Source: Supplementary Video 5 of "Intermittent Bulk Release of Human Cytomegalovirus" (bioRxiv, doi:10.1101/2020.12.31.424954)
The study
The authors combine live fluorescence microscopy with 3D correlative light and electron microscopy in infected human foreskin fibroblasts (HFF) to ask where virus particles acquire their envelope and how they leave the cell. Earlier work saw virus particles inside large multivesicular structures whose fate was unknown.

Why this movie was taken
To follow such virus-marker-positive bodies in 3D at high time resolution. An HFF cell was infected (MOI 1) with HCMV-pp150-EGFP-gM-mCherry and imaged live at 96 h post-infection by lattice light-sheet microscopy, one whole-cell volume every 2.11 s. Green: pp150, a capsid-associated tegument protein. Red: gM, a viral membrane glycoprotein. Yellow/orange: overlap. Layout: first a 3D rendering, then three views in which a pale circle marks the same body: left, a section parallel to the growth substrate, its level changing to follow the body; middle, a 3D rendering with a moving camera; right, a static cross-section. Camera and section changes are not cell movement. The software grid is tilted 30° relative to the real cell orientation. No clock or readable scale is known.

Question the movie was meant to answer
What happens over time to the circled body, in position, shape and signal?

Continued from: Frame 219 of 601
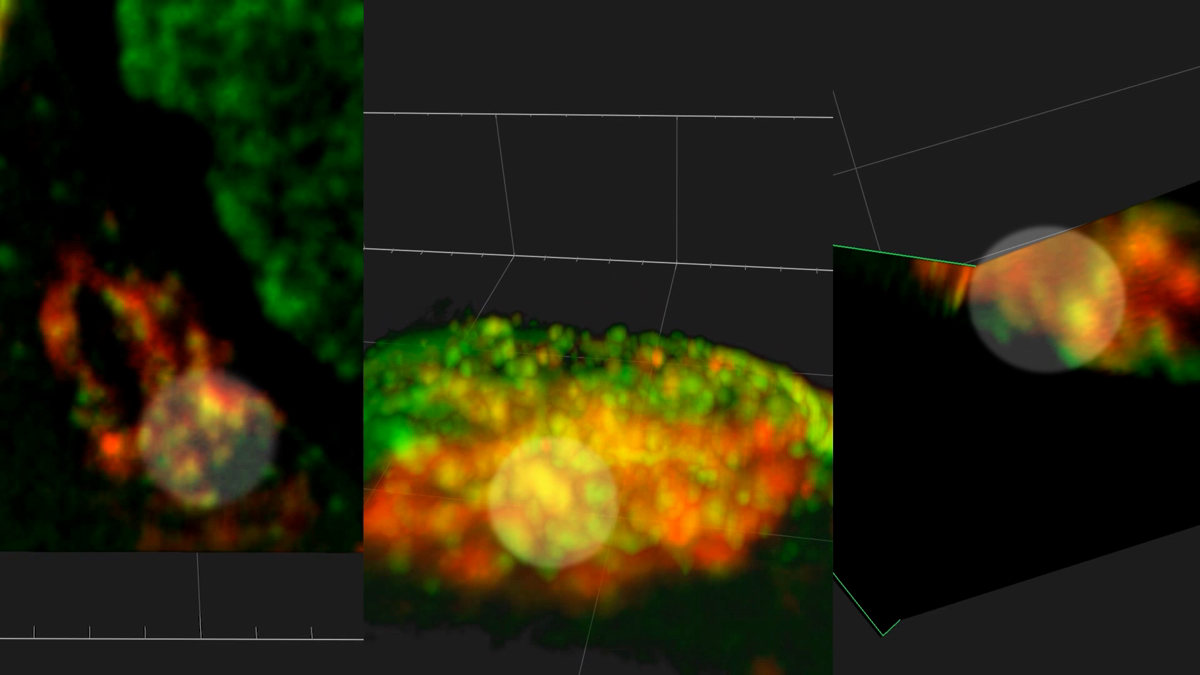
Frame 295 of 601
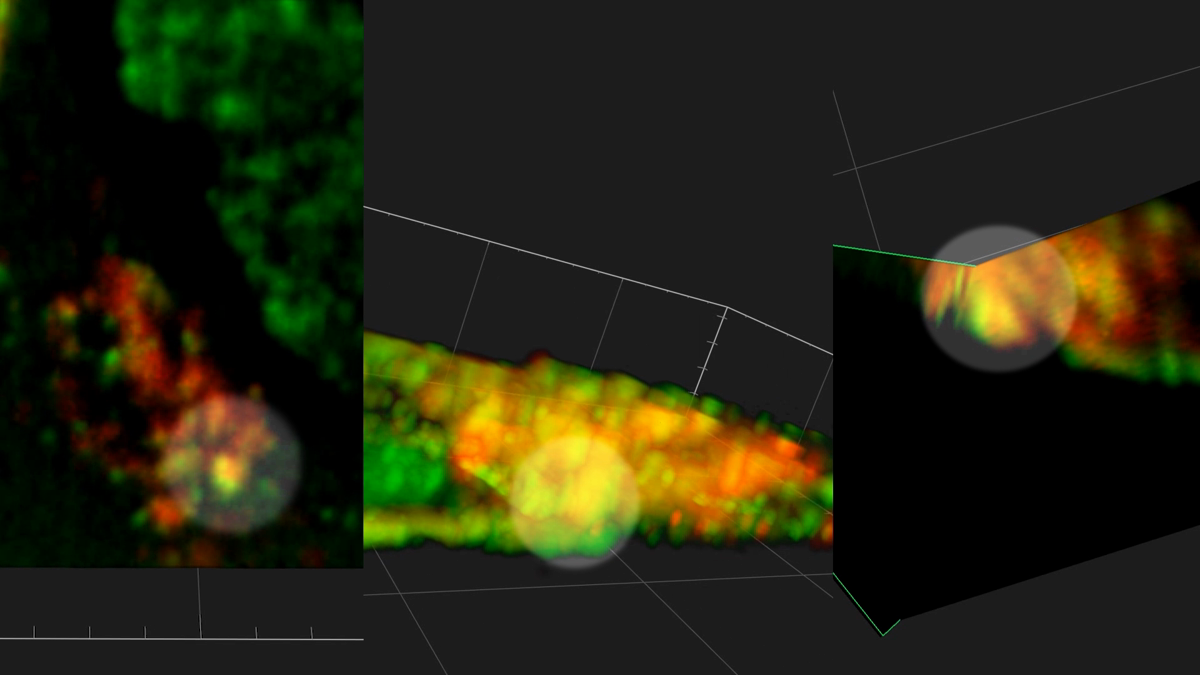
The circled body reverses its back-step and then travels outward from the compartment as a compact core carrying both pp150 and gM. By about frame 225 it is back near its former position. Around 227-233 it looks stretched in the section that follows it while it fades in the fixed cross-section, so it had probably slipped out of that plane rather than lost cargo. By about 241 it is compact and bright in both again.

It then moves toward the compartment's thin margin, covering about one and a half times its own width over the interval. The advance is uneven, with a pause or small reversal around 260-275, as expected of cargo on cytoskeletal tracks with competing motors; pushing by crowded neighbours could also be jerky. Edge-on, the body now sits low in the cell near a pp150-rich surface layer, which fits delivery of a multivesicular body toward the plasma membrane. Its tall shape edge-on may partly be blur along the depth axis.

Nearness to the surface is not fusion: no spreading of cargo is visible. The changing membrane outlines around the gM-poor space may simply reflect the section following the body.

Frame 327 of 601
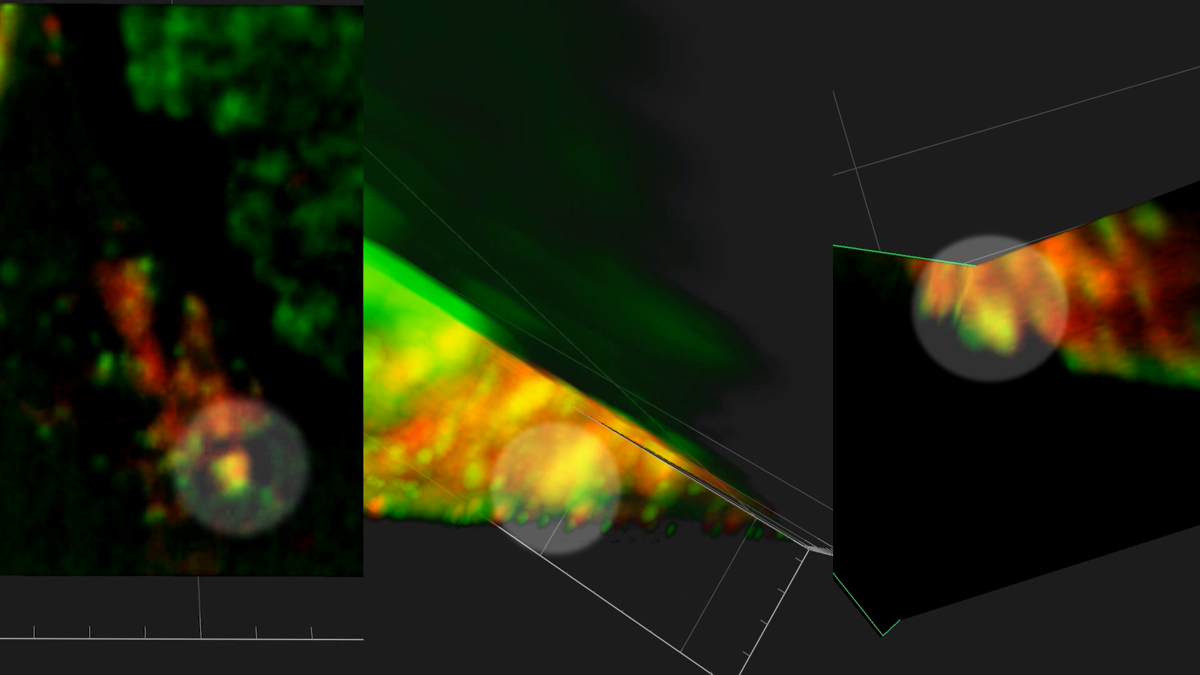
The circled body keeps its cargo together while it probably continues toward the cell surface. Its compact core still carries both pp150 and gM, with no sustained scattering. In the static cross-section it shifts slightly farther toward the nearby cell face, and its brightest part now projects there as a narrower lobe. The section following it passes through less of the gM-rich compartment and a patchier nuclear region, as expected nearer the cell's surface, so those losses need not mean that either is shrinking.

Edge-on, small pp150 spots, some with gM, line the face just beyond the body. If they are particles outside the cell, as suspected earlier, the body is approaching a surface where virus has already accumulated.

A small gM-rich carrier passes beside the body and moves off without visible fusion. The body's slight late paling in cross-section could be early cargo loss, but a compact core persists, so turning or partly leaving that plane is likelier.

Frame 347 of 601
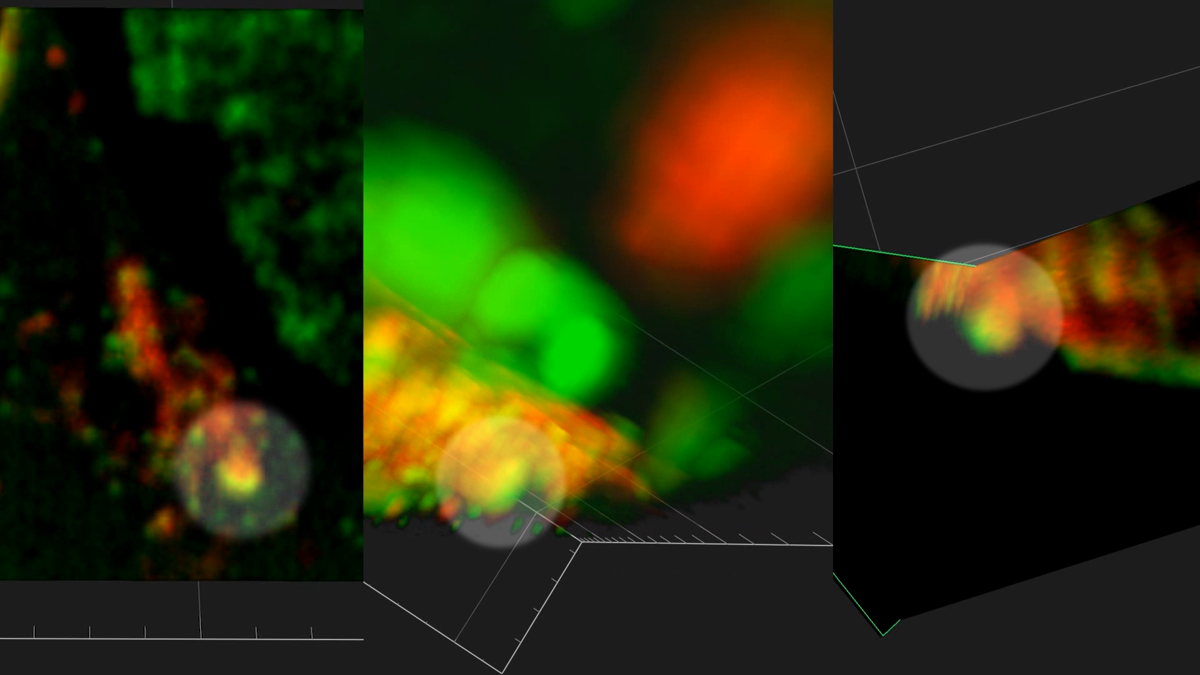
The circled body keeps drifting toward the cell surface and the compartment's thin margin with its cargo together. Its core shifts by nearly half its width in the section that follows it, and in cross-section its centre moves closer to the nearby face, so delivery has not yet stopped. Slow, directed transport or steady pushing by neighbours would both fit.

In the fixed cross-section the body dims in both markers, but in the section that follows it the core stays about equally bright. It is therefore more likely sliding partly out of the fixed plane than losing virus, which weakens the case for early release.

The body's outline changes from a narrow, tilted lobe to a rounder one. Its pp150-rich part lies toward the outer face, with more gM on the side toward the compartment. Virus could be unevenly packed inside it, or a gM-rich neighbour could be pressed against it; a strand of gM-bearing membrane still reaches it from the compartment.

The large pp150-rich and gM-rich shapes looming above are probably parts of the nuclear region and carriers magnified as the camera closes in, not swollen organelles or expelled virus.

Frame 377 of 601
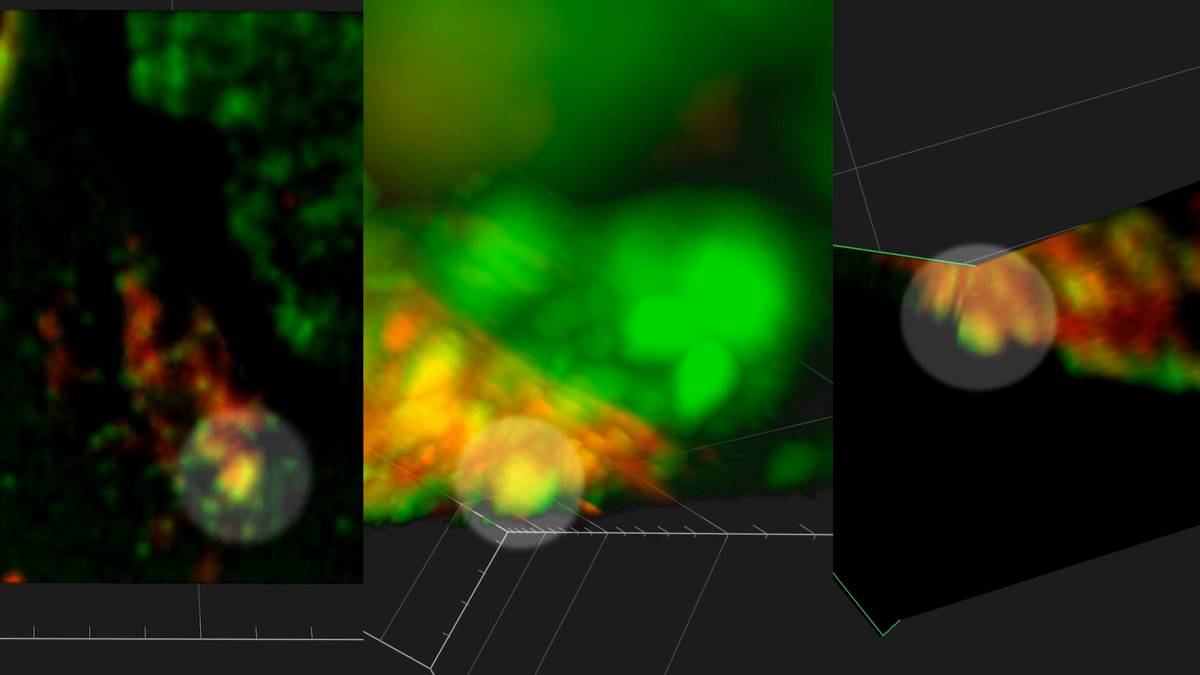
The circled body reaches its resting place near the cell surface: its drift slows and ends by about frame 365, and afterwards neither section shows further progress. Its core keeps both pp150 and gM, varying between rounded and slightly elongated, and stays about equally bright in the section that follows it, so there is no sign of release. The stop suggests tethering, docking or a barrier such as the cortical cytoskeleton, but none of these is labelled.

The body's neighbourhood is less settled. The gM-bearing strand leading to it becomes more broken up, and a lobe carrying gM stands out beside it in cross-section. Because the section level hardly changes here, compartment membranes or carriers are probably rearranging around the body. Small pp150 spots flank the core, as they did before, so they are not evidence of escaping particles.

The large pp150-rich shapes above remain clustered; their apparent spreading follows the turning camera, and they are probably the nearby nuclear region.

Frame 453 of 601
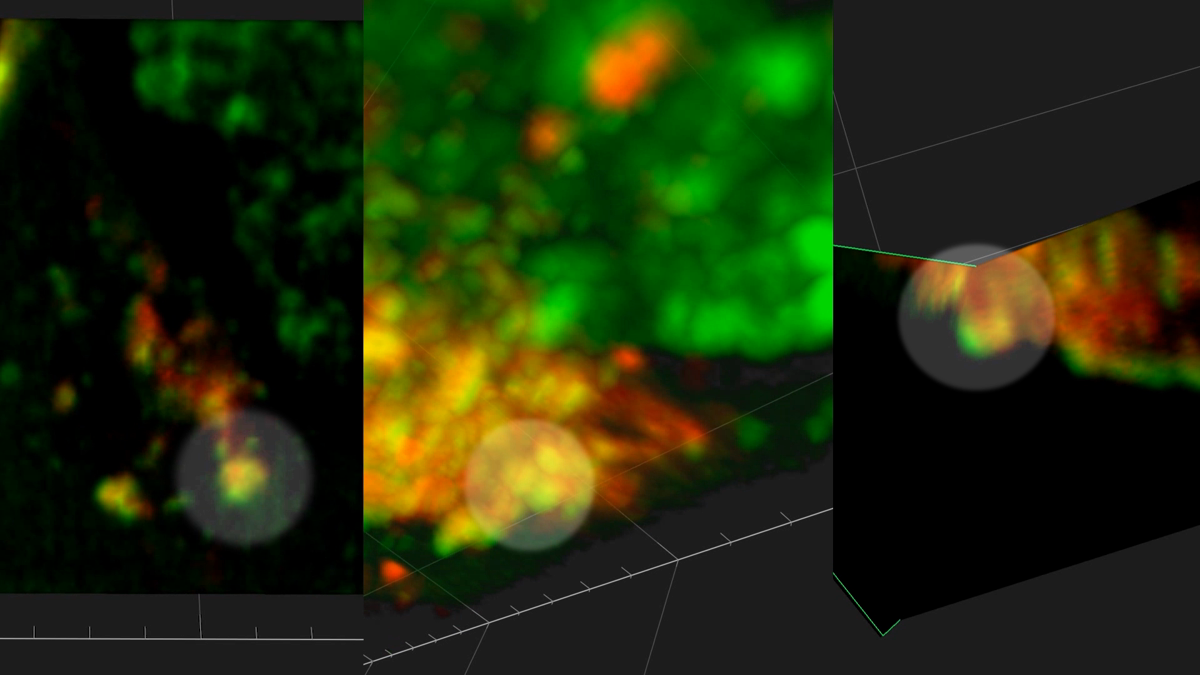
A second virus-laden body joins the circled one near the cell surface. A structure carrying both pp150 and gM appears suddenly at about frame 395, first small and elongated, with a chain of smaller spots between it and the compartment's strand. It becomes rounder and brighter by about 413 and then persists. It appears while the section level is almost constant, so it was probably a carrier arriving, perhaps assembling from or trailing smaller pieces. It does not look like material shed by the circled body, whose core keeps both markers and dims only slightly.

The circled body itself remains parked, becoming rounder and more compact in the section that follows it. In cross-section its outer end hardly advances, but a gap beside it grows darker after about 427, so it may be losing membrane contacts with the compartment there. The gM-bearing strand leading to it thins late on, just as the section begins to sink faster toward the surface, so that thinning may not be real detachment.

As the view pulls back, the mottled pp150-rich nuclear region lies beside the compartment. No release is visible.

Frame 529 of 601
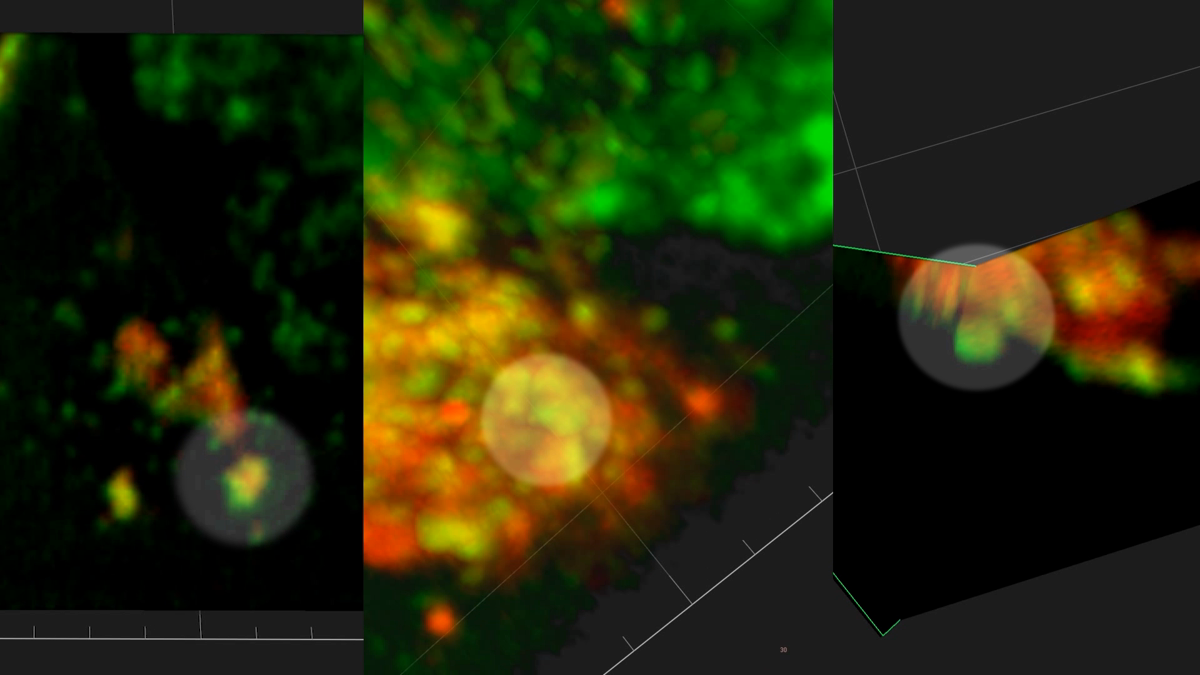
The circled body stays parked while its part in the fixed cross-section changes from mixed to pp150-dominated. From about frame 475 to 530 this outer knob loses roughly two fifths of its gM signal but little pp150, while the gM-to-pp150 balance in the nearby compartment hardly changes, so general fading of the gM label is a poor explanation. Loss of gM with retention of pp150 would be expected if the body had fused with the plasma membrane, its limiting membrane had spread and its virions had stayed put. The alternative is that a gM-rich part or neighbour moved out of the fixed plane.

The section that follows the body supports the fusion reading only weakly. Its core dims modestly in both markers, slightly more in gM, but it remains a compact dual-marker cluster, and this section was sinking until about 515. The neighbouring dual-marker body also narrows and becomes relatively poorer in gM, which could mean a shared fate or merely the same change of level.

The gM-bearing strand reshapes into two lobes joined by a thinner bridge, one still reaching toward the body. No membrane opening or spreading of cargo is resolved.

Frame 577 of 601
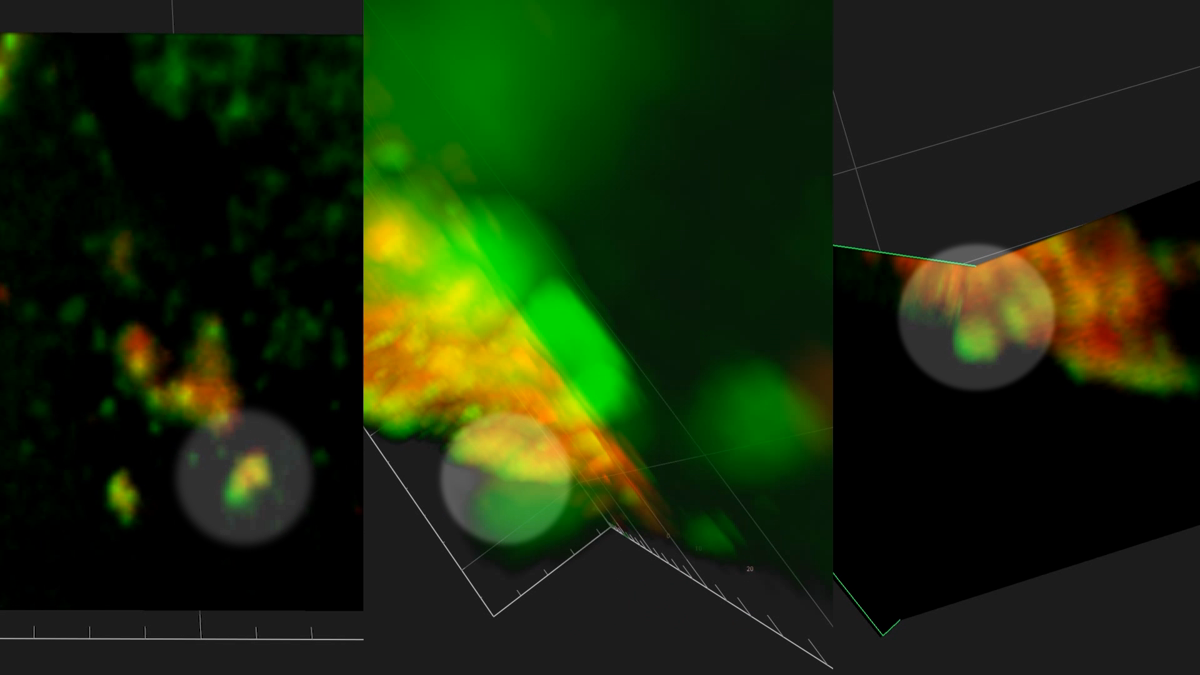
The circled body has settled into a steady state near the cell surface. In cross-section its pp150-dominated knob keeps the same depth and the same marker balance, so the loss of gM there was lasting rather than a flicker. In the section that follows it, now at a fixed level, the body keeps a nearly constant area and a pp150-dominated end making up roughly a third of it, and becomes more elongated. Virus may be packed off-centre in an intact body, or released particles may be held as a patch against the membrane; a stable cluster fits either. The sections now repeat images and advance about once every three frames, so this steadiness covers only about half a minute.

Nearby membranes also persist. The two gM-rich lobes stay joined by a bridge that varies in brightness, a dual-marker lobe remains beside the knob in cross-section, and the second dual-marker body stays in place.

Turned edge-on, the circled region lies at the compartment's surface-facing edge, with fainter pp150 signal beyond it. This supports a position near the plasma membrane, but does not show fusion.

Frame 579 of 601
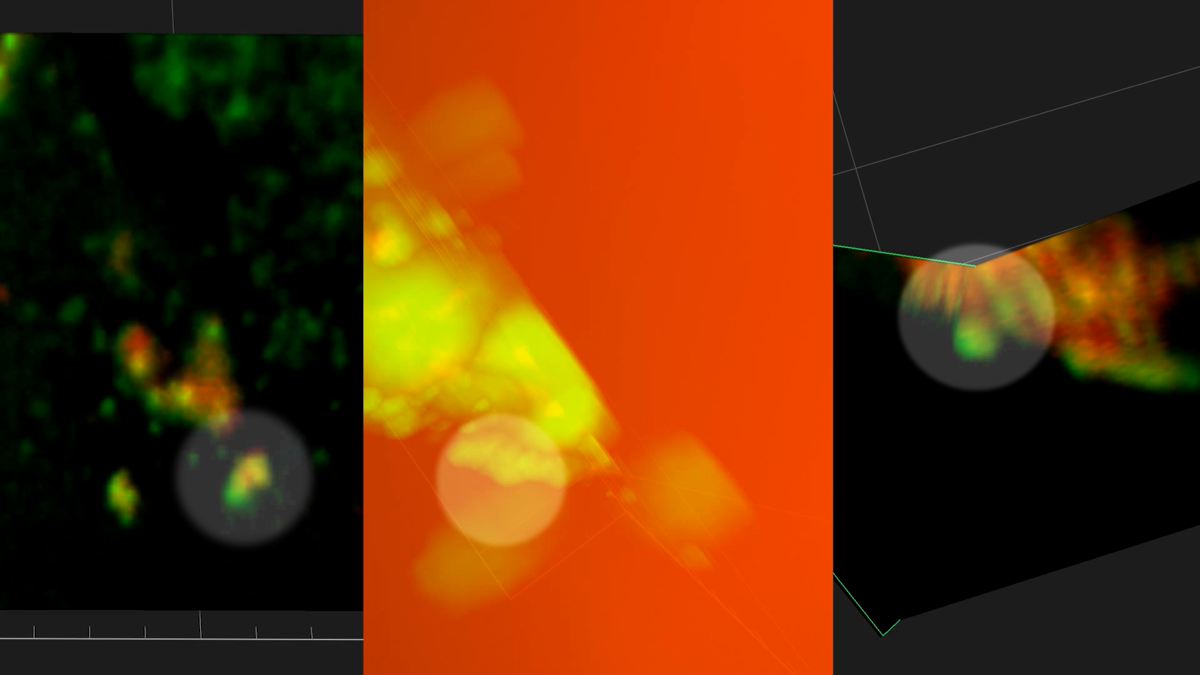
The circled body shows no new behaviour, and little could be expected: only about one new volume, some two seconds, separates this moment from the last. The section that follows it is the same image repeated, so its unchanged shape is not independent evidence of stability. The cross-section does advance, and there the pp150-rich knob stays at the same depth with its cargo together.

The dual-marker lobe beside the knob dims slightly but is still present. Having lasted much longer than this small change, it is more likely a persistent neighbouring structure with a fluctuating signal than something passing through the plane or losing its virus.

The sudden gM-channel flood in the 3D view covers even the space outside the cell while the cross-section stays normal, so it is a rendering effect, probably of the close camera, not a burst of glycoprotein or membrane fusion.

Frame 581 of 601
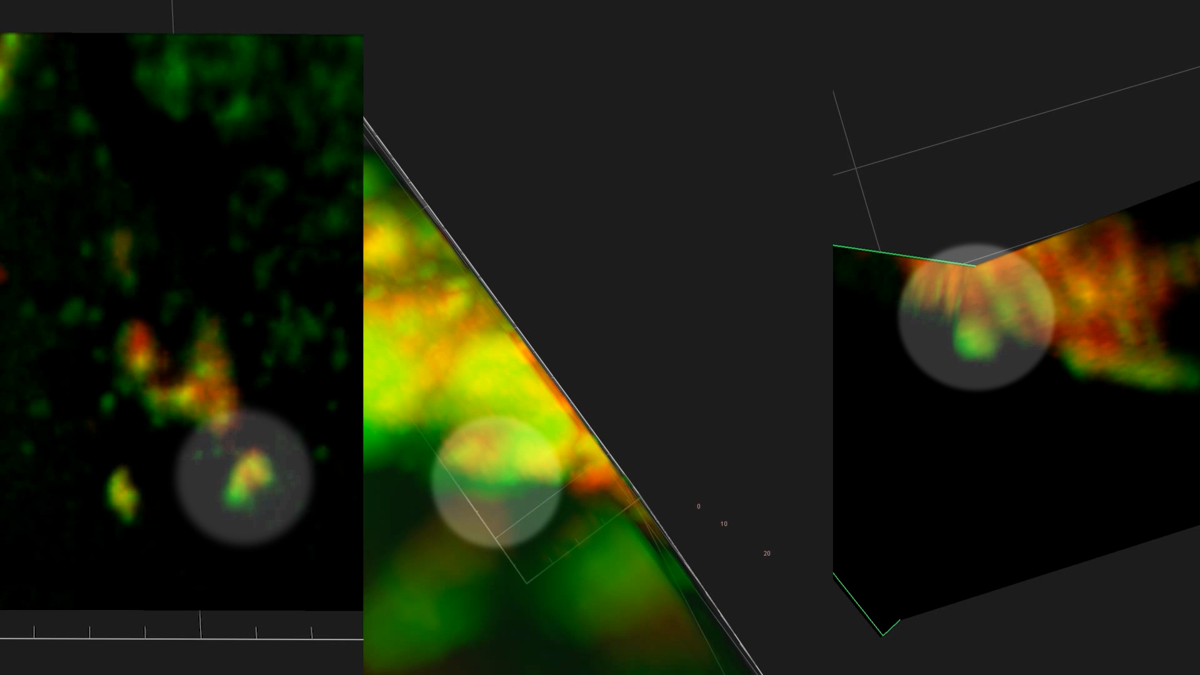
The circled body remains parked near the cell surface, with nothing new beyond a moment's fluctuation. This time the section that follows it advances by a volume while the cross-section repeats its image. In the new section the core still carries both pp150 and gM, the pp150-dominated portion stays at the same end, and the neighbouring dual-marker body and gM-rich lobes persist. The uneven marker arrangement is therefore reproducible from volume to volume, which fits virus packed off-centre or pp150-bearing particles held beside the body, but does not show release.

The gM-channel flood has gone at once, confirming that it was a rendering effect. With it gone, the 3D view shows the circled region at the compartment's edge, its gM-bearing side toward the compartment and a pp150-richer rim facing away. This agrees with the cross-section, although the very close camera blurs neighbouring structures together and resolves no contact with the plasma membrane.

